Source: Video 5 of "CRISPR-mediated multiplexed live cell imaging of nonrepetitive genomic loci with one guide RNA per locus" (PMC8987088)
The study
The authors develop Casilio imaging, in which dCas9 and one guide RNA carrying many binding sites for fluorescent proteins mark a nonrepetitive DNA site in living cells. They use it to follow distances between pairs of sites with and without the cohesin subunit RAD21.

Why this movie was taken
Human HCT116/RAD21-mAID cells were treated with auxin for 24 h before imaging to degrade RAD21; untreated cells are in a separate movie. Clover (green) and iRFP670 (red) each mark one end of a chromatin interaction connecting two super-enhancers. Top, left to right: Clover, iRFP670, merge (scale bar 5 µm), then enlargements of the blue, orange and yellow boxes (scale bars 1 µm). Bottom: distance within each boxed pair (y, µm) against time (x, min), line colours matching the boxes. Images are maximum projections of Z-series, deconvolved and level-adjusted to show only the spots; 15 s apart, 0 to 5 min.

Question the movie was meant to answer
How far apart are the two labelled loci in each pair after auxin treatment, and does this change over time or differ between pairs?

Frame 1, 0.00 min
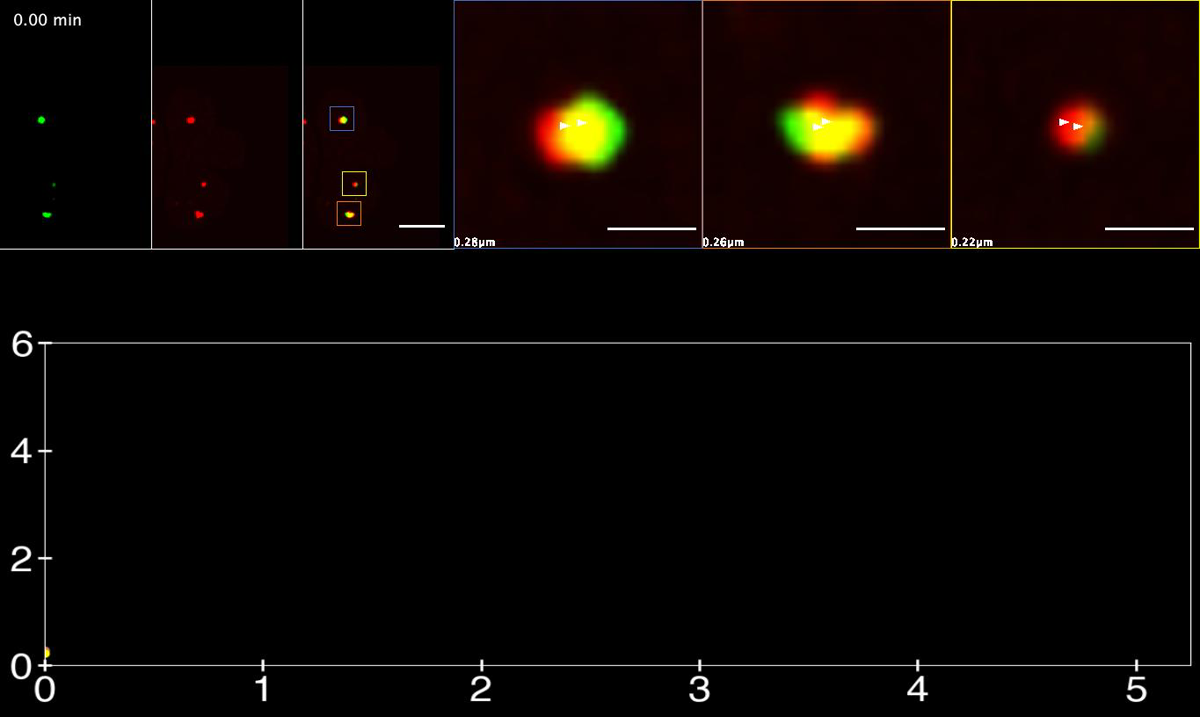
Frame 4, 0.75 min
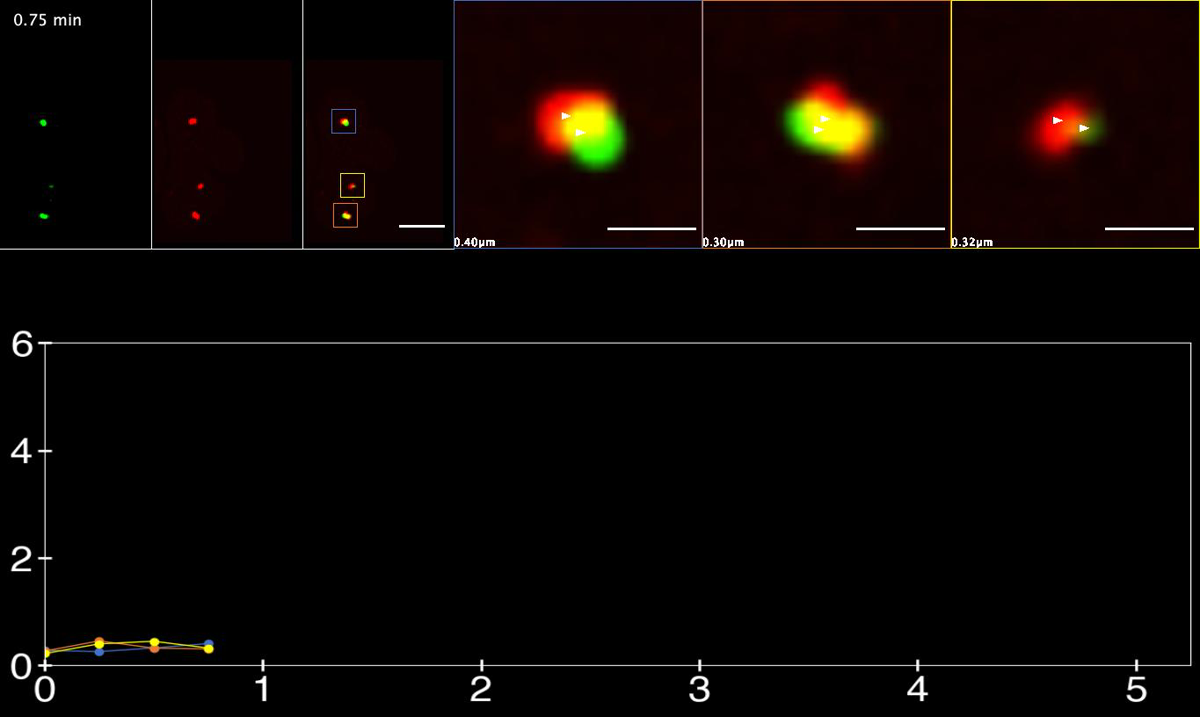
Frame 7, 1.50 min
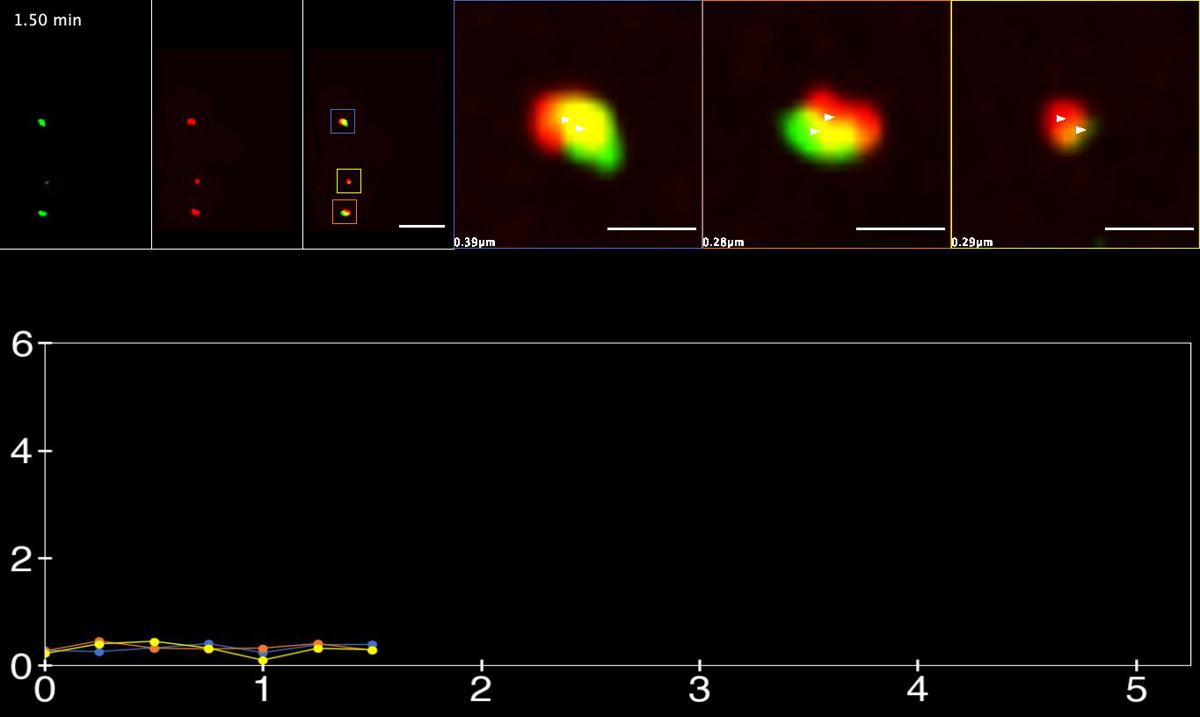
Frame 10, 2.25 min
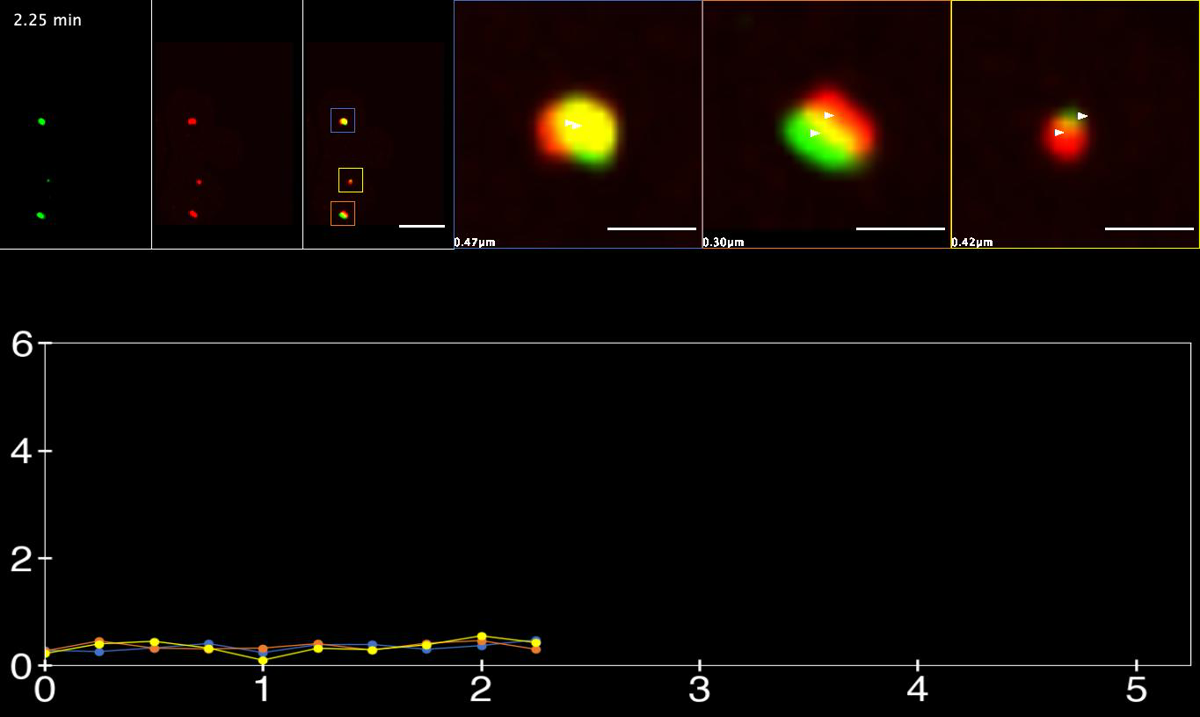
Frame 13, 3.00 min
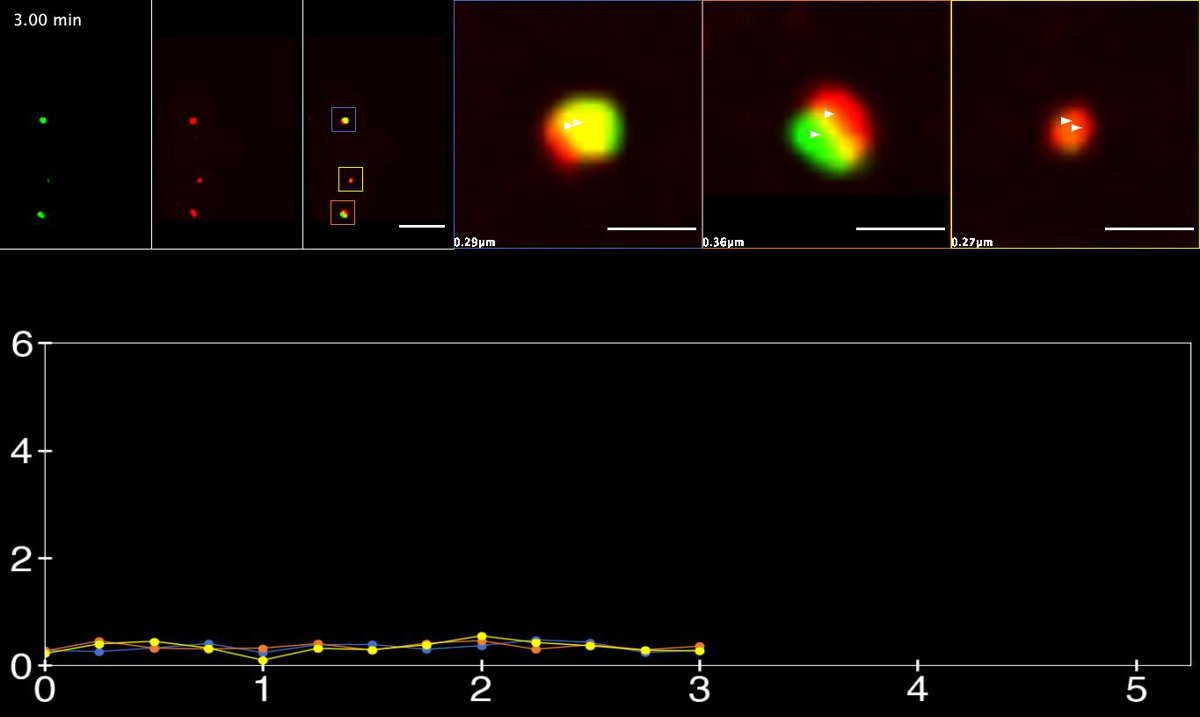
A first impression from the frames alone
Each bright pair keeps its own fixed in-plane orientation for minutes, in opposite directions, while its distance fluctuates every 15 s. Frames: in the first pair, iRFP670 lies on the same side of Clover in nearly every exposure (it appears on both sides at 4.25 and 5.00 min). In the second pair, iRFP670 lies on the opposite side of Clover, within one quadrant, in all exposures from 0.00 to 3.25 min and again at 4.50 min. The third pair's Clover moves above, below and across its partner. Hand calculation from the printed distances gives little 15 s memory in the first pair's distance (lag-1 correlation about 0.2). Inference: one channel offset cannot produce opposite directions in spots about 10 µm apart. The two bright pairs therefore seem to hold a conformational axis for minutes rather than tumble freely, which weakens the tumbling reading in the notes for 2.25-2.75 min. A stiff or crowded local environment, attachment to a larger structure, or slow polymer relaxation could hold the axis. Much of the fast change in distance may be depth error or local jitter. Scalar distances hide this behaviour.

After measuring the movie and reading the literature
Two DNA spot pairs mostly keep sides
In two of three spot pairs in one movie of cohesin-depleted cells, the red label stayed mostly on one side of the green label for up to five minutes (opposite sides in the two pairs), which fits the slow memory of chromatin shape already known from live imaging but could also be the lasting shape of broad spots.

Do two super-enhancer loci that stay close after cohesin loss tumble around each other, or keep a lasting arrangement? This movie cannot settle the cause: no bead images, raw stacks or equally close untreated pairs were available. It can show whether the arrangement lasts.

In 2 of 3 pairs, in 1 movie, it mostly does. The vector from Clover to iRFP670 points left in 19 of 21 frames in pair 1 and right in all 21 in pair 2; the mean vectors are 158 degrees apart. Their difference in x, 0.31 ± 0.03 µm, is immune to any common colour offset. A linear field distortion fits poorly, because pair 3, lying between them, has the wrong sign. The authors' bead correction is at most 0.035 µm in plane for iRFP670.

'Fixed' goes too far. Pair 1 wanders: its mean shrinks and turns after frame 13, and the difference between the pairs falls from 0.37 to 0.22 µm. Pair 2 slides into the lower image edge, which touches the spot at frames 14, 15 and 17, when its distance seems to fall to about 0.14 µm; that should not be read as biology. The sample drifted about 3 µm, and the pairs share a y shift of about 0.1 µm, as expected if the colours are taken seconds apart (lag inferred, and weak in pair 3 alone). Pair 3 shows no clear direction, perhaps only because its Clover spot is dim.

About the mean, pairs 1 and 2 jitter by roughly 0.1 µm per axis, close to white noise at 15 s, so chromatin motion and measurement error cannot be separated.

The eight pairs measured in Videos 1 to 4, with or without RAD21, all keep direction for ten minutes, but they are farther apart and so easily would. They are not a proper control.

The likeliest explanation is slow relaxation of chromatin conformation, known for Sox2 and immunoglobulin segments, and formalised as two-locus vector dynamics. The main rival, not excluded, is a lasting shape of broad saturated spots holding several locus copies; cohesin-depleted HCT116 cells become multilobed with duplicated territories. Nothing here shows stiffness, tethering or a cohesin effect.

The paper shows the opposite ordering in Fig. 4g but, in what I read, analyses only distances. This is a modest further case of known behaviour. The deciding test is 3D vector autocorrelation in the deposited raw stacks, with beads, against untreated pairs of equal separation.

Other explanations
1. One constant channel offset: excluded as sole cause by opposite signs.
2. Position-dependent misregistration: unlikely, about 0.05. Pair 3 lies between pairs 1 and 2 at nearly the same x; a linear field predicts +0.084 µm in x and -0.083 ± 0.024 is seen. This assumes pair 3 has no large offset of its own; a nonlinear field is not excluded, and the reader's bead test was not possible.
3. Sequential-channel lag during drift: partly real. The field edge moves about 3 µm in 2.75 min; common y offset follows drift rate (r 0.62, slope equal to about 5.6 s lag; above all 20 circular shifts), and y moves by +0.108 ± 0.040, +0.075 ± 0.034 and +0.111 ± 0.072 µm in the three pairs between frames 1-12 and 13-21. Against it: pair 3 alone follows drift weakly (r 0.29), and frame-to-frame correlations between pairs within frames 1-13 are low (-0.38 to 0.23). It cannot give opposite x offsets; R after correction is 0.79 and 0.90. The lag is inferred.
4. Static shape of broad spots holding several locus copies or aggregated label: about 0.3, not excluded. Spots are lobed and saturated. RAD21-depleted HCT116 cells form multilobed nuclei with duplicated territories, and Fig. 4g shows adjoining lobes; copy number here is unknown.
5. Edge clipping: can explain the late shortening of pair 2, not frames 1-10.
6. Pair 3 truly freer versus dimmer and noisier: cannot tell.

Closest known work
Nearest: PMC6534382 (opened): Sox2 and its enhancer in live ES cells; few pairs explore their full range in 25 min, distance has memory across 20 min, with 180 nm relative steps per 20 s. Same: slow conformation with fast local jitter. Differs: distance not direction, a different locus, no cohesin loss.
PMC6591236 (opened): VH-DHJH segments trapped in configurations allowing only local motion, with step anti-correlation; uses displacement vectors and removes rotation and error. Different locus, no RAD21 loss.
PMC9882297 (opened): 3D inter-locus vector, two-locus MSD and autocorrelation, relaxation times in fly embryos; the formal version of the proposed test.
PMC10022681 (opened): chromosome 19 orientation to the nuclear radius; not direction memory of a close pair.
PMC7708632 (opened): cohesin-depleted HCT116 cells form multilobed nuclei; relevant to the multi-copy rival.
Left as new: only the locus and condition, an 8 Mb super-enhancer pair after RAD21 loss, in two pairs. Opened papers were read in passages, so absence is not proven.

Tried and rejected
Common offset (rejected by the pair difference); linear scale or rotation misregistration (pair 3 does not interpolate); drift lag as full cause (seen in y, wrong symmetry for x); dependence on centroid rule (soft and hard thresholds agree within about 1-2 px); persistence as special to this movie (all eight other measured pairs persist); lower 15 s memory here as special (21-frame windows of the other pairs range from 0.09 to 0.76); rotation of the lobe holding pairs 2 and 3 (little, by hand; not testable for pair 1).

